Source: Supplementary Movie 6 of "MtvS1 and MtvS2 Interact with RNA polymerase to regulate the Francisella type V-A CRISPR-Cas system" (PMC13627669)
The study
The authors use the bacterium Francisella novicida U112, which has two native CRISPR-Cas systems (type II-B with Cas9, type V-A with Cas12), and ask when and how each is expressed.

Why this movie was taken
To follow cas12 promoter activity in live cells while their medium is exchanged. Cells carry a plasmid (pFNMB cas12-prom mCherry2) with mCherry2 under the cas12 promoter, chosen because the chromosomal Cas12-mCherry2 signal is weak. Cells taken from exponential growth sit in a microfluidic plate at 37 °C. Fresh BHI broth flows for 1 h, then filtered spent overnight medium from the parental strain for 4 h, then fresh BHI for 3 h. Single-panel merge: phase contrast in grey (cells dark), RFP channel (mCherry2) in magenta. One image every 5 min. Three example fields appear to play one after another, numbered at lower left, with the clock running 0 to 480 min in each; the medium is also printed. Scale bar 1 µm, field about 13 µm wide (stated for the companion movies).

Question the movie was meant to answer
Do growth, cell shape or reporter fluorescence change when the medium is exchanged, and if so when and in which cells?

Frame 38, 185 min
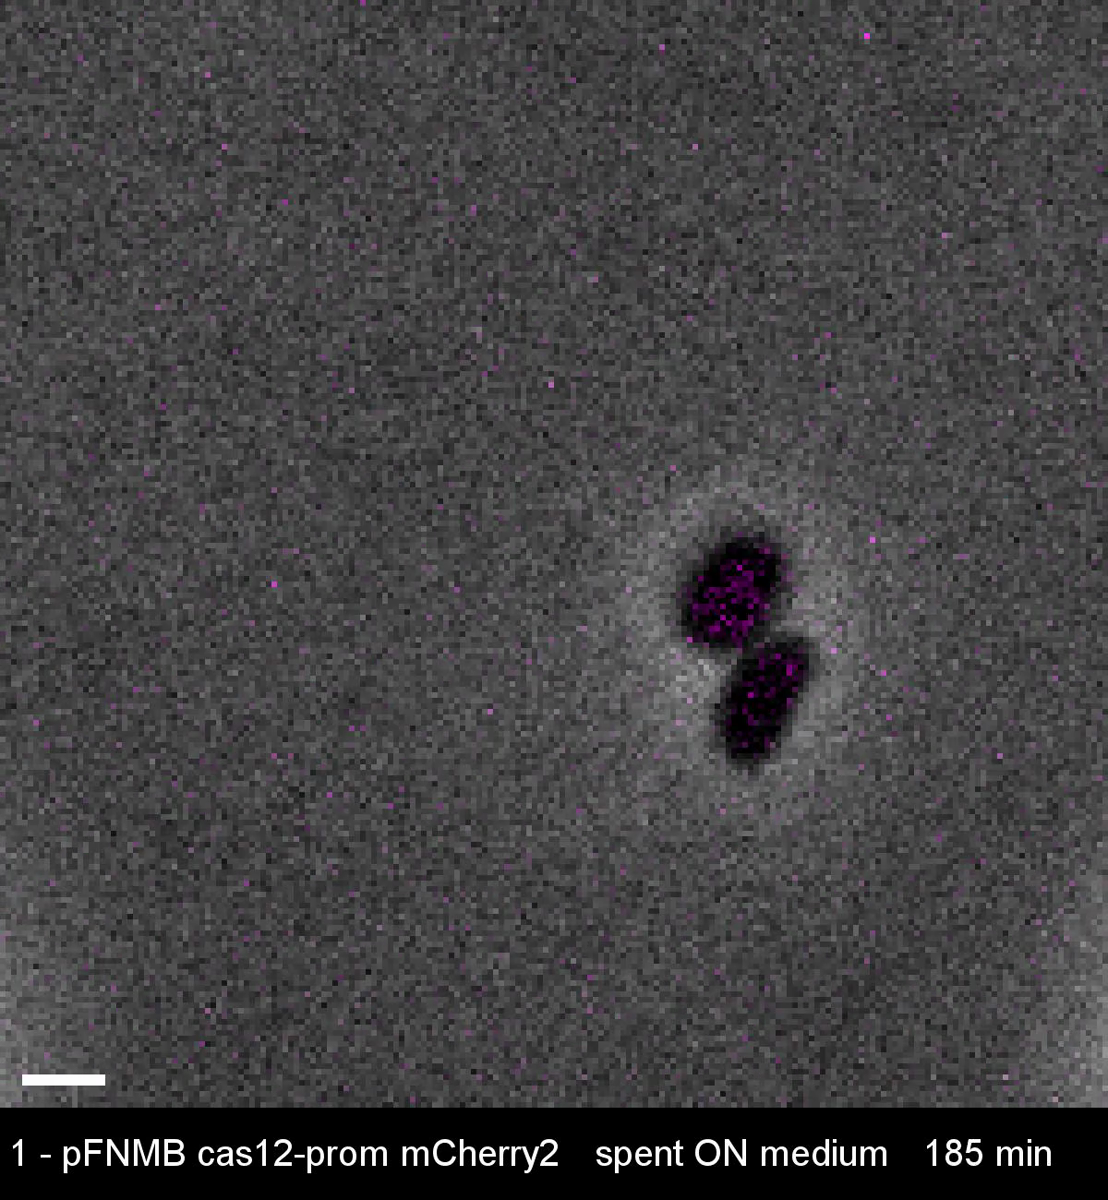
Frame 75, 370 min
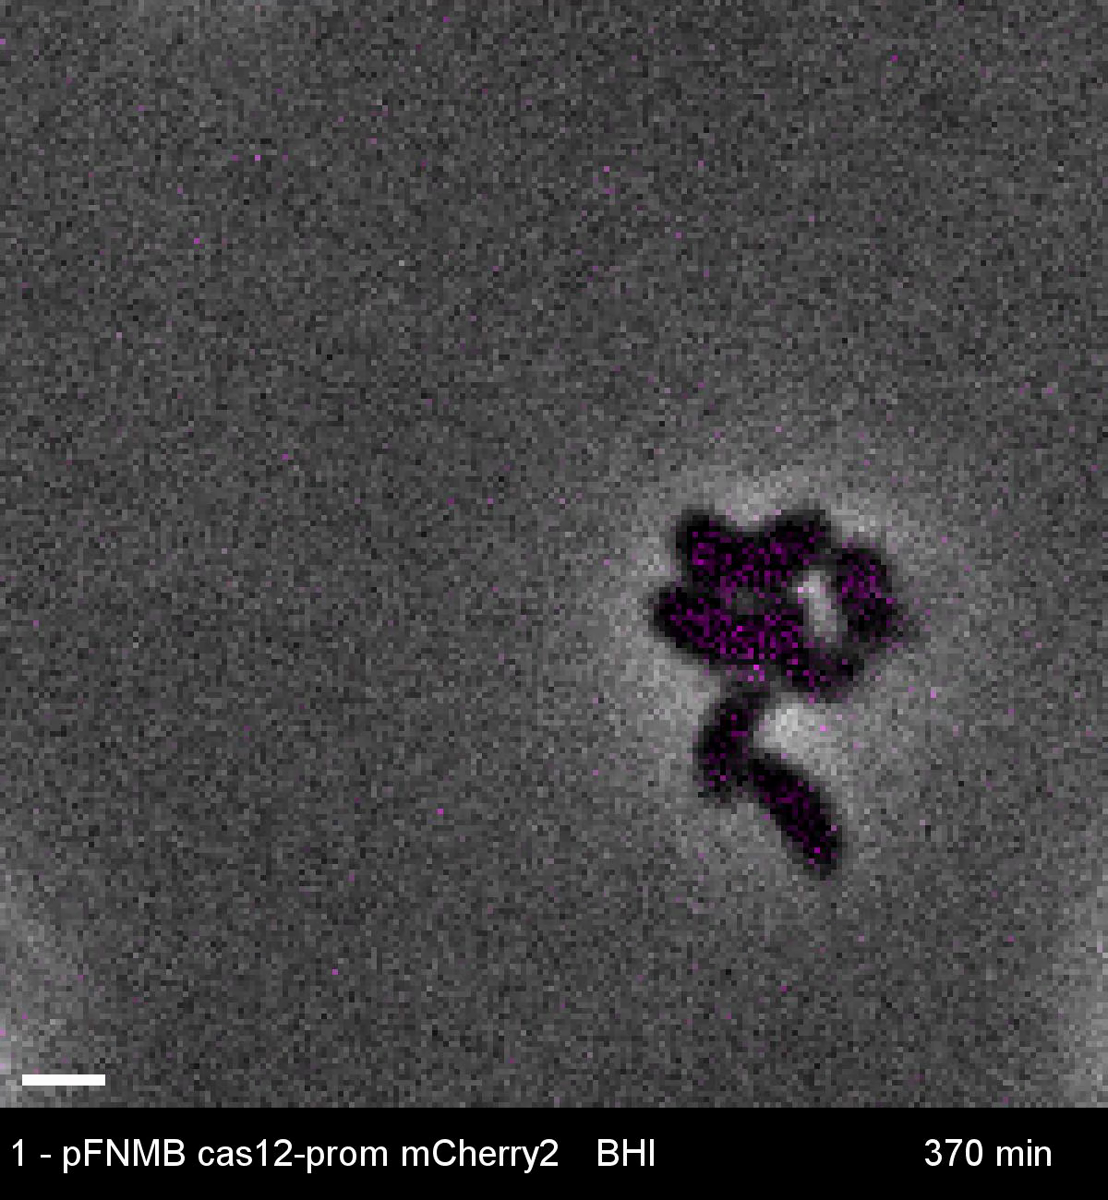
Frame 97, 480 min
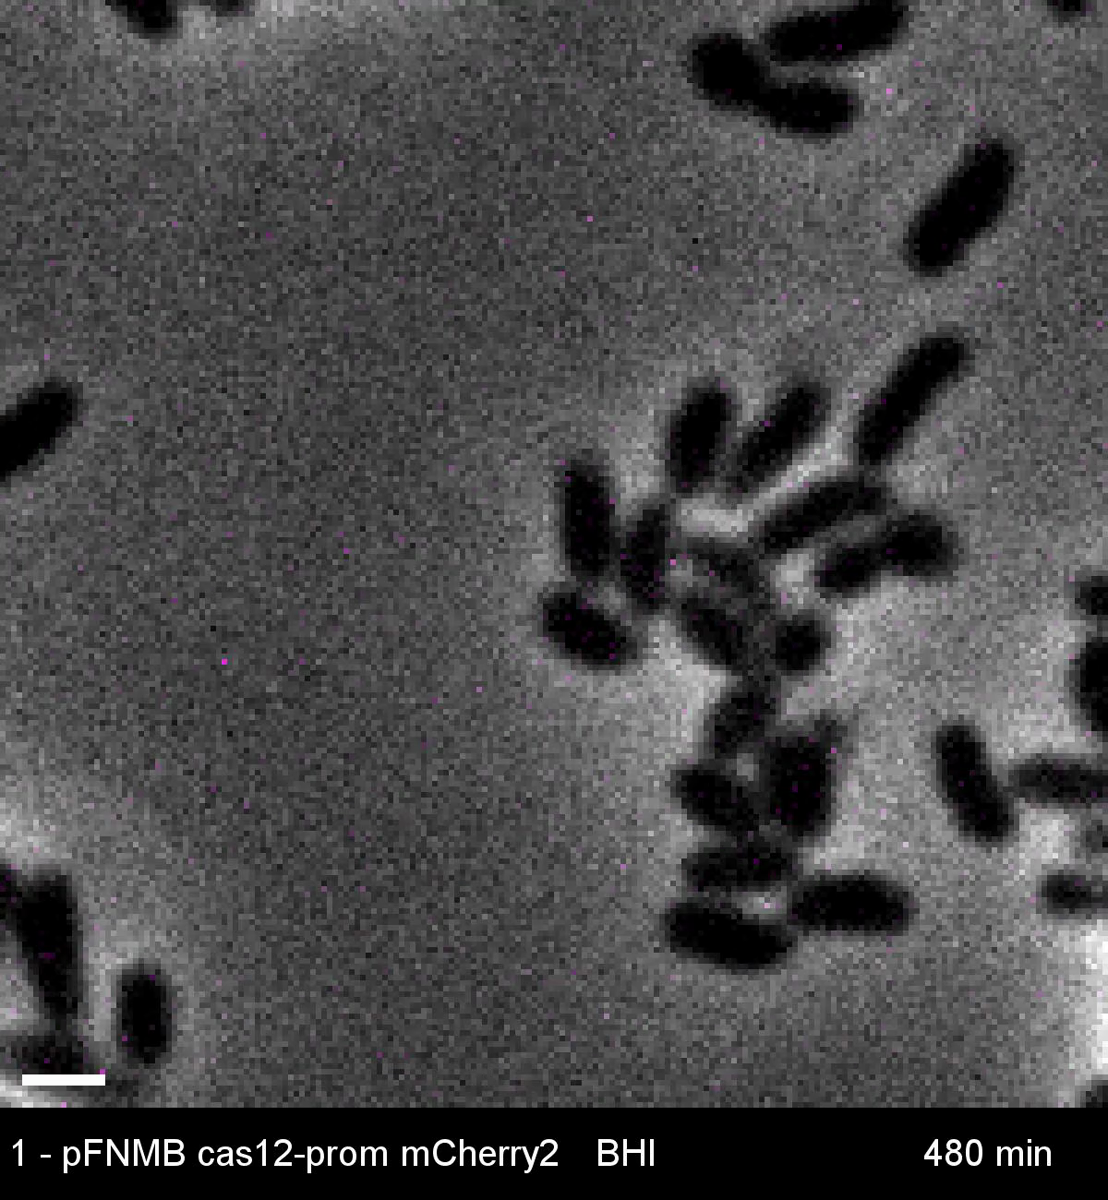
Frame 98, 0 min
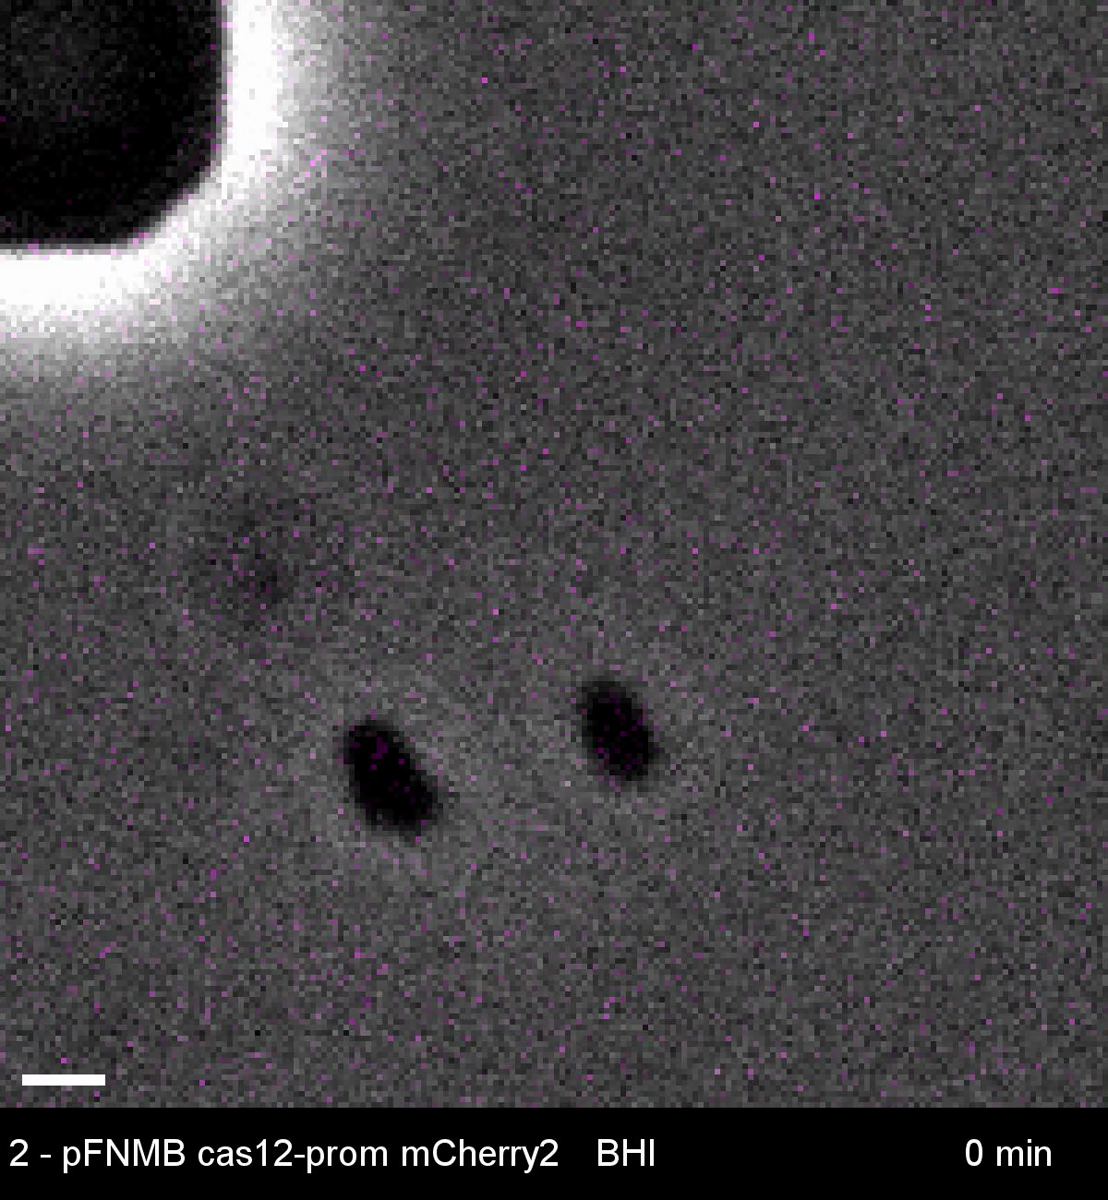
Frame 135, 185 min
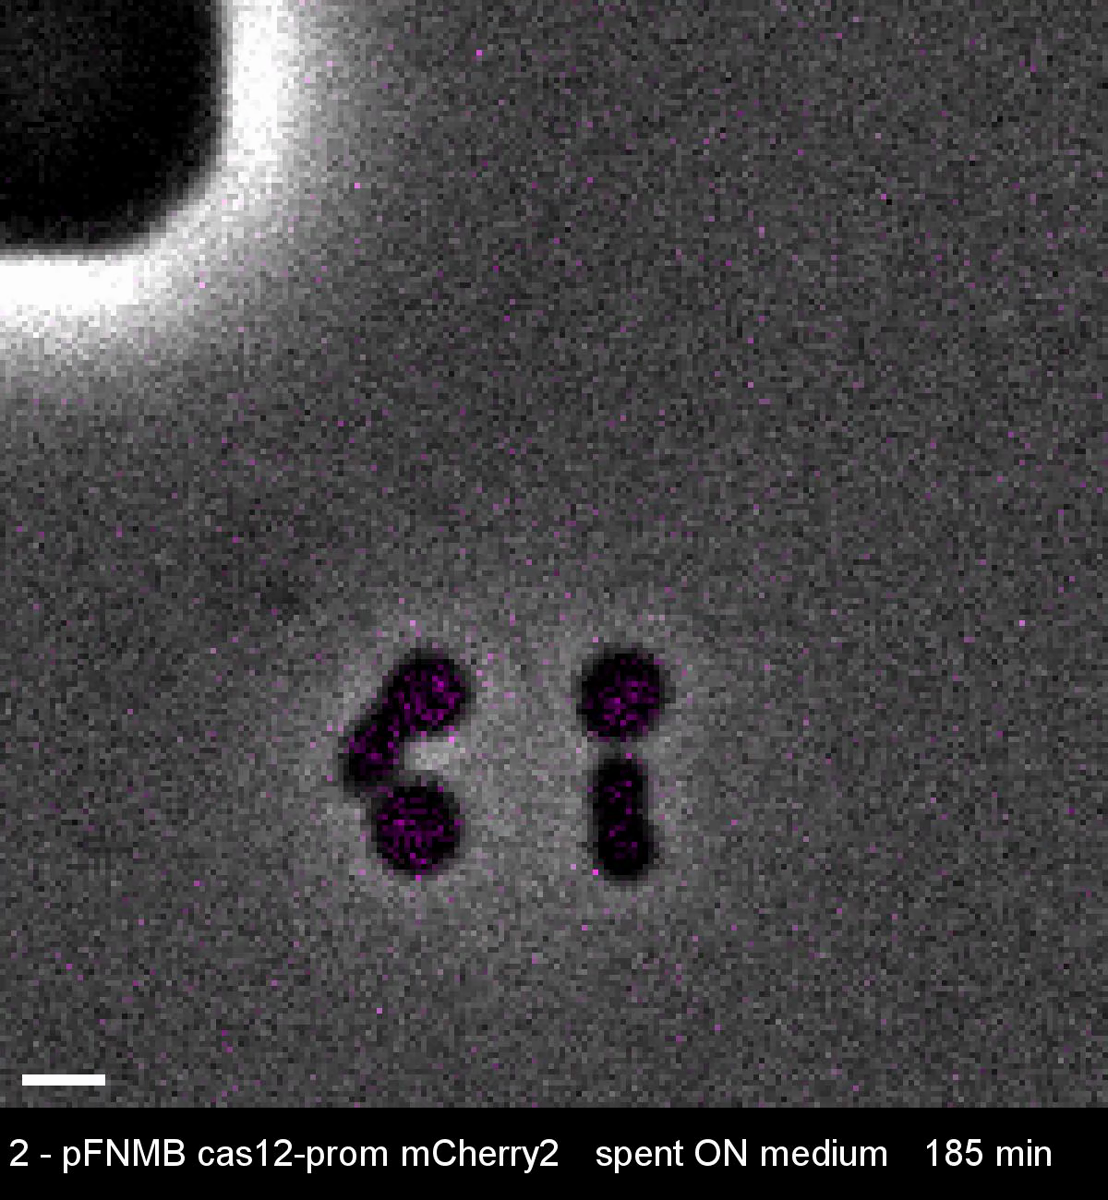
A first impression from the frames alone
Reporter rise and rod-to-coccus rounding seem linked cell by cell. Seen: in field 1 the upper cell rounds between 155 and 185 min as its signal becomes clear, while the lower cell becomes stubby and bright later (about 215-280 min). In field 2 round bodies brighten and the cell that stays a rod remains dim. In field 3 the upper sisters are round by about 105 min, when reporter is only just visible. The order suggests rounding begins with or just before detectable reporter. Inference: one signal may drive wall remodelling and cas12 expression, or the shape change may mark cells that have entered the state. Greater thickness raises signal modestly, mCherry2 maturation delays it and display clipping exaggerates contrast. Field 3's similar-shaped twins differ at 185 min, so the link is not strict.

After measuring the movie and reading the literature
Rounding and cas12 switch-on start together, unevenly
In used-up broth, eight of nine filmed Francisella cells with a plasmid cas12 reporter began to change from rod towards ball at very different times, and cells that began earlier also lit up earlier, yet in companion movies some cells round up without lighting up at all.

Three tests needed to establish cause cannot be run here: raw fluorescence, a constitutive second colour, and an experiment that blocks or induces rounding. What follows concerns timing only.

Growing Francisella novicida are rods and become coccus-like in overnight culture. In Movie 6 cells meet spent medium, and the first reader suspected that rounding and the cas12 reporter start together in each cell.

I tracked nine cells. Eight change shape; one stays a rod and stays dim. The eight start between 105 and 190 min, and their reporters become detectable in nearly the same order: rho 0.93 for a low threshold and 0.97 for a higher one, within-field exact p 0.014. Shape change starts before or within 10 min of the lower threshold in 7 of 8 cells.

The link is narrower than it sounds. Fitting the signal's breakpoint instead of a threshold lowers rho to 0.50, and requiring a 25% shape change lowers it to about 0.55; neither is significant. Two of the eight were already short at the start; without them the within-field test cannot go below p 0.083. Completion of rounding has no fixed order: reporter first in three, shape first in three, ties in two. Total reporter is unrelated to shape, and short-term changes in width and signal do not track each other.

Companion movies show the two responses can part. In Movie 5, with the chromosomal fusion, all eight tracked cells round, but three stay dim, while in one field the brightest cell is still a rod. Among the five that light up, the onset correlation is not significant. In Movie 7, six of six tracked mtvS1-mutant cells round without displayed Cas12 signal. That display lacks even background noise, so the paper's RT-qPCR is the stronger evidence that cas12 needs MtvS1. Heat-treated medium leaves both tracked cells elongated.

My preferred account is that each cell begins responding at its own time, and this start launches a shape branch and an MtvS1-dependent cas12 branch that then run separately. A simpler account, one trigger with independently timed branches, remains at about a quarter. The nature of the trigger is untested.

The source reports both responses and their separation in the mutant, shows these fields in Supplementary Fig. 4, and gives kymographs. I found no per-cell shape and reporter timing there or elsewhere. Main Fig. 4 could not be opened; only 4e was seen. What is new is a small correlation in eight cells, worth repeating with raw data.

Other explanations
1. One medium trigger, two independently timed branches with no shared cell-level start (about 25%). For: reporter breakpoint and late-shape comparisons show no firm link; Movie 5 exceptions. Against: within-field exact p 0.014 for the onset link in Movie 6.

2. Local microcolony or flow differences set both times (part of the 25%, or a contributor). For: field 3 is early in both, field 1 late. Against: the within-field permutation removes field means and still gives p 0.014, though with 72 arrangements only.

3. Rounding causes cas12 expression, for example through wall stress (about 5%). For: shape first or tied in 7 of 8. Against: 3 of 8 Movie 5 cells round and stay dim; 6 of 6 mutant cells round with no displayed signal. Not excluded if it acts through MtvS1; blocking rounding is the missing test.

4. cas12 expression causes rounding (under 2%). Against: the mutant rounds.

5. Thickness or clipping makes rounded cells cross the display threshold (5-10% as main cause of the onset link). For: widths increase about 1.1-1.7 fold; the display clips low values; breakpoints show a weaker link. Against: signal divided by volume still rises roughly tenfold, and the reporter total rises as well.

6. Growth arrest stops dilution, raising reporter (contributor). For: the dim rod keeps slowly enlarging (volume 0.45 to 0.57). Against: field 1 upper enlarges too (0.70 to 1.02) and is bright.

7. Plasmid copy number or maturation explains twin differences (untested).

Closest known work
Nearest, opened: PMC13627669 (the source). Same: rounding and cas12 rise in spent medium, and their separation in the mtvS1 mutant. Left as new: that onset times of the two co-vary between individual plasmid-reporter cells (8 cells), and that 3 of 8 parental Movie 5 cells round while staying dim.
PMC13484505 (preprint of the source, passages opened): same text.
PMC9877522 (Francisella peptidoglycan enzymes review, passages opened): LdcA loss gives smaller, rounder cells; no spent medium, no cas12.
Not opened, abstracts only: PMC10212085 (E. coli curli, stochastic all-or-none activation on entry to stationary phase; no shape link); PMC9239169 (P. aeruginosa graded and bimodal density responses); PMC6385201 (B. subtilis nearly coccoid under deep starvation).

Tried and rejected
- My first version said the order claim fails. That rested on completion of rounding (AR<1.6). Testing the start of shape change reversed it, so that statement is withdrawn.
- My first version also offered fast rounding (within 5-10 min) as special to the mtvS1 mutant. Withdrawn: in Movie 5, parental cells also fall sharply by 75 min in 6 of 6 cells tracked in fields 2-3 (e.g. 2.75 to 1.55). At 65 min the mutant values were 1.18-1.94, with three of six at 1.5 or above. Movie 6 cells are slower, but run, medium batch and plasmid all differ.
- Rejected: duplicated frames; thickness alone; field 3 alone (fields 1-2 only: rho 0.70-0.90, n=5, exact p 0.12 and 0.04).
- Failed segmentation in a check and failed Movie 5 field 1 tracking; the latter was redone with new seeds, whose contours were not separately displayed.
- Field 3's bottom body was treated as one cell though it looks two-lobed.
- Movie 8 is not wholly inert: one round cell is visible in field 2 and one of two tracked cells shortens to AR 1.8-1.9.
- Searches 19, 20, 29, 30, 35, 36 returned no Francisella cell-by-cell study; they cover titles and abstracts only.

